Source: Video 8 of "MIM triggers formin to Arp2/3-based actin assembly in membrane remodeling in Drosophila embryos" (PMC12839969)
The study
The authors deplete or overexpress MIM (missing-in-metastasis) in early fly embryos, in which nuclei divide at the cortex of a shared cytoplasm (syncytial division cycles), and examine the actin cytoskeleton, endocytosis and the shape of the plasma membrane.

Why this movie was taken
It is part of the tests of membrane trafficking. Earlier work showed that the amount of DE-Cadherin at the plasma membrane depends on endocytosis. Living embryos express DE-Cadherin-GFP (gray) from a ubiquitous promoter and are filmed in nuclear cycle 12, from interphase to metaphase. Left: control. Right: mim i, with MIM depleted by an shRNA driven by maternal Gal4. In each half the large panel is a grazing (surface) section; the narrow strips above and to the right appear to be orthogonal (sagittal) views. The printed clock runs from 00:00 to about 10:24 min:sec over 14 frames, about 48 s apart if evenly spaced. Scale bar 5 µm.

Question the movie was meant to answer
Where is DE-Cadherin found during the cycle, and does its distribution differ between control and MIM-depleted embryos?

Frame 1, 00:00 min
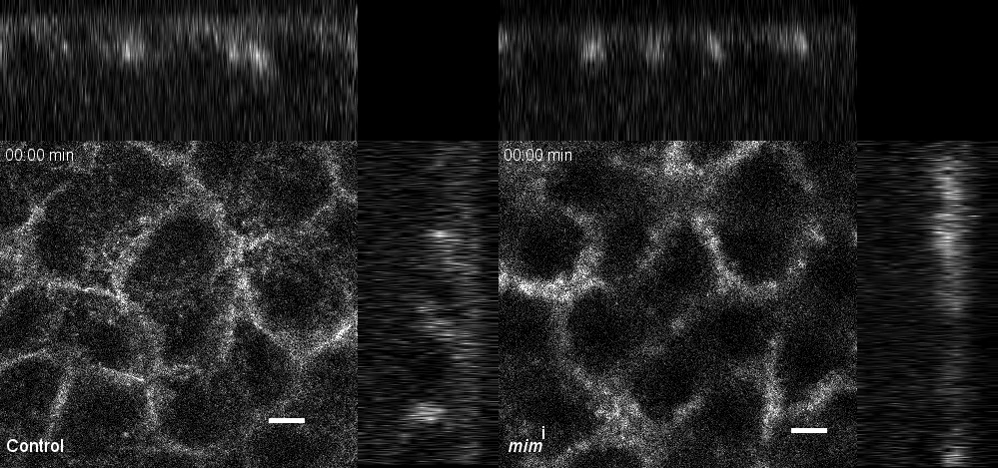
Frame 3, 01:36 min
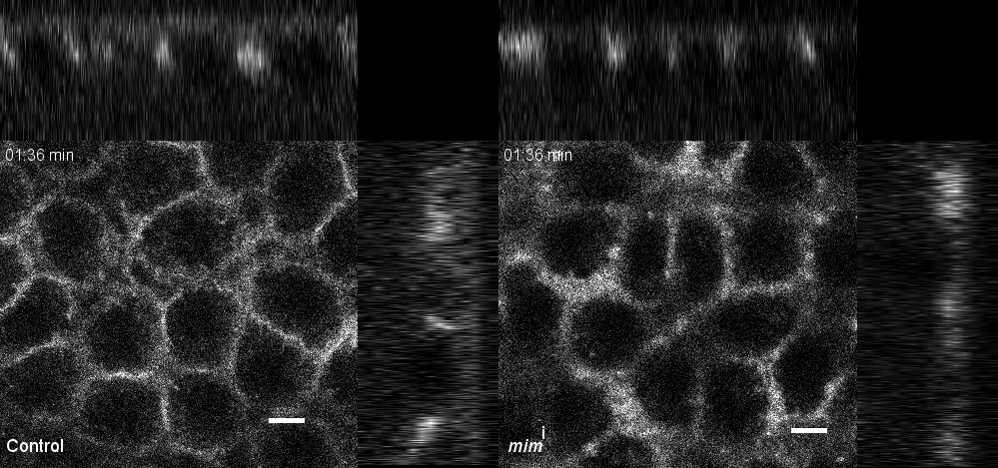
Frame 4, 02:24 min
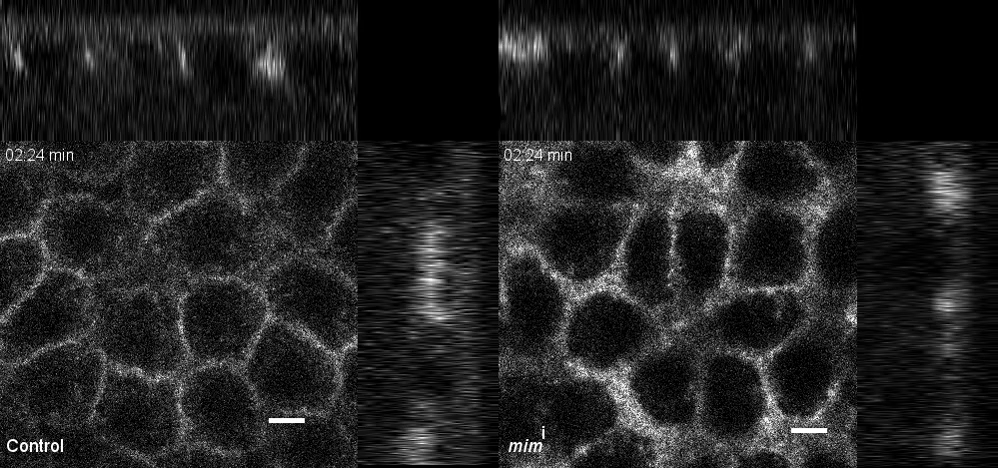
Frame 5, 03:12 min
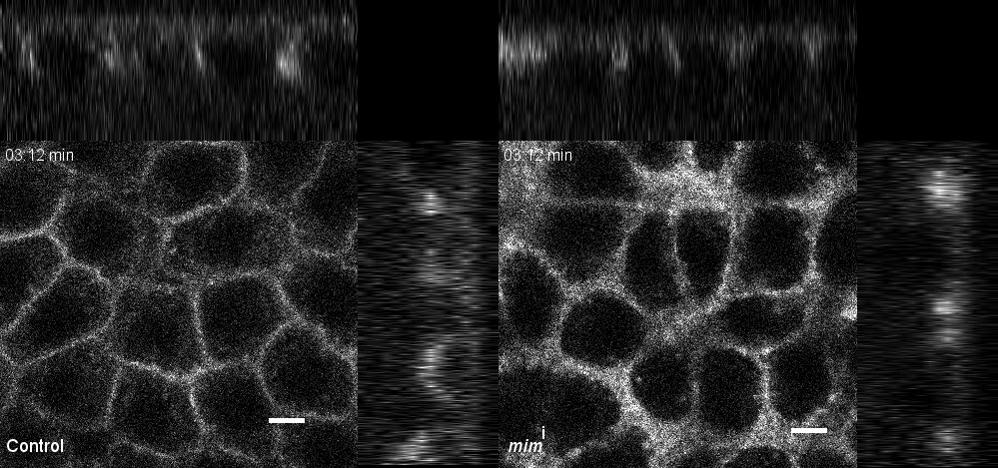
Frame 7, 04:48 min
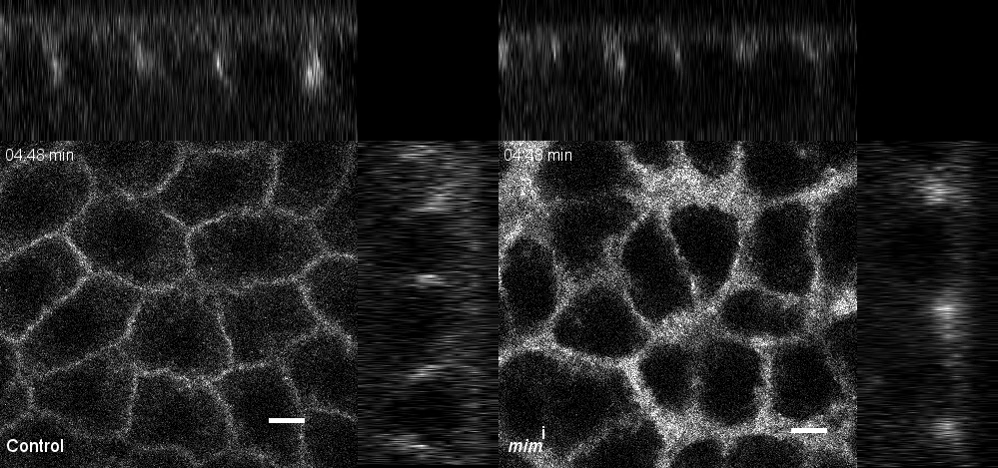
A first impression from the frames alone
Broad cadherin zones grow out of thin or faint borders, so they may be flat membrane that never folded in. Seen: at 00:00-01:36 the slanted border below the narrow neighbours is a thin, faint line. From 02:24 to 04:48 it widens into a bright band, and the zone above the pair also widens and brightens. Control junction zones narrow over the same period. In the upper side view at 01:36-03:12 a wide, shallow cadherin patch looks like a plateau, not a streak. Inference: the zones are not only leftovers of early membrane that was not taken up. The flat cortex between caps may be expanding, with cadherin-rich membrane arriving but not being folded or pressed into paired sheets. Wide flat membrane predicts a different primary defect (failure to invaginate or zip) from ruffled or poorly internalised membrane. The background does not separate these.

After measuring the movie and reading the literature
Cadherin gaps widen; flat membrane not shown
In one fly embryo lacking MIM, two cadherin-rich zones between nuclei brighten and spread at the filmed depth, but only one of the two still widens when followed in side view, and the movie cannot tell flat membrane from folded or finger-covered membrane.

The test that the claim needs, resolving one sheet from folds or fingers under a broad zone, cannot be run on this movie. What can be tested is whether the zones grow once depth is held constant.

Between nuclear caps of the early fly embryo, a strip of cortex is normally squeezed into a thin furrow before mitosis. In this MIM-depleted embryo, 2 of 2 named zones spread in the grazing plane. The slanted band goes from 2.1-2.7 to 3.3-4.4 µm wide, then 3.1 µm by frame 9. The upper zone's bright area rises from 21 to 99 µm² by frame 6 and later halves. Control borders sharpen.

Pixel-noise matching shows that the right-hand strip cuts both zones at x=710 and that the grazing plane is fixed. Caps stay at constant depth while the zones sink, so part of the growth is membrane entering the plane. In this section the zones part company. The slanted band also widens by a fixed threshold at two shallower depths, and its depth-summed signal doubles, although its half-maximum width rises and falls. The upper zone narrows from 41 to 19 px and deepens. So 1 of 2 zones supports fixed-depth widening, and 'never folded in' fails for the other.

From frame 5 the zones are usually thicker in depth than cap membrane and about 4-10 times brighter, but at frame 3 they overlap, and control furrows are 2.9-9.0 µm deep. Thickness therefore does not decide between flat, ruffled and furrowed membrane. A membrane-marker movie of another MIM-depleted embryo shows finger-like protrusions in wide inter-cap zones, but no growth of those zones. The wide patch in the upper strip lies elsewhere and has control counterparts.

The paper already reports cadherin in cortical patches and excess protrusions, tied to reduced endocytosis, and shorter furrows. The nearest precedent is Arp3 depletion, with failed furrows and a broad myosin band on flat cortex. MIM depletion lowers Arp3, so a similar failure is plausible; that link is inference, and the paper's larger caps sit awkwardly with it.

Best reading, about even odds: unclosed inter-cap cortex, probably carrying protrusions, that sinks into the imaging plane and, in one band of one embryo, also widens. Its shape and cause are untested.

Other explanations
1. Flat membrane that never folded in (the reader's reading), about 20%. For: the slanted band stays shallow and wide; Arp3 RNAi embryos show a flat cortex with a broad myosin band. Against: the upper zone narrows and deepens, so it fails for 1 of 2 zones; usually thicker and brighter than the cap sheet, though enrichment plus blur is not excluded.

2. Mainly a section effect: constant-width zones sinking into the plane, about 20%. For: steeper growth at depth 58; half-maximum band width is not monotonic; upper zone does not grow in section. Against: the band's depth-summed signal doubles.

3. Excess cadherin from reduced endocytosis without shape change (the authors' emphasis), about 10%. For: FM1-43 and Rab5 fall and membrane/cytosol cadherin rises (Fig. 4). Against: whole-slice depth sum does not climb (484k, 463k, 357k, 482k at frames 1, 5, 7, 9); one slice, so not excluded.

4. Focus drift or saturation: rejected.

5. Local nuclear spacing or lateral motion in one field: not excluded; n=1 embryo.

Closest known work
Nearest: PMC8410080 (opened). Arp3 RNAi embryos (8 of 9) keep a rough cap border; the cortex stays flat with a broad myosin band and furrow ingression fails. Same: wide inter-cap zone, branched actin low. Differs: myosin not cadherin, cycles 10-11, MIM not tested. Left as new: only the time course of one cadherin band in one MIM-depleted embryo.

PMC4359736 (opened): dynamin controls furrow formation; DE-cadherin is taken up in interphase. Passages read do not describe growing broad zones.

PMC8149123 (opened): Arp2/3 regulators and cap growth; no cadherin zones in passages read.

PMC4640550 (opened): loss of Steppke expands furrow bases; basal, not sub-apical.

PMC8627554 (search abstract only): Rho signalling is high in the inter-cap cortex.

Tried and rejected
Focus drift (cap depth constant); saturation; the upper-strip plateau as a section of the named zones (wrong position, matched in control). Noise matching worked for the YZ strips but only weakly for XZ (mim-i r=0.14; control r=0.07, not trusted); smoothed correlation gives mim-i row ~252. Skeleton widths in tGPH movies compare poorly with cadherin because caps are labelled too. Depth thickness as a test of flat against folded: not decisive, since control furrows span the same range.

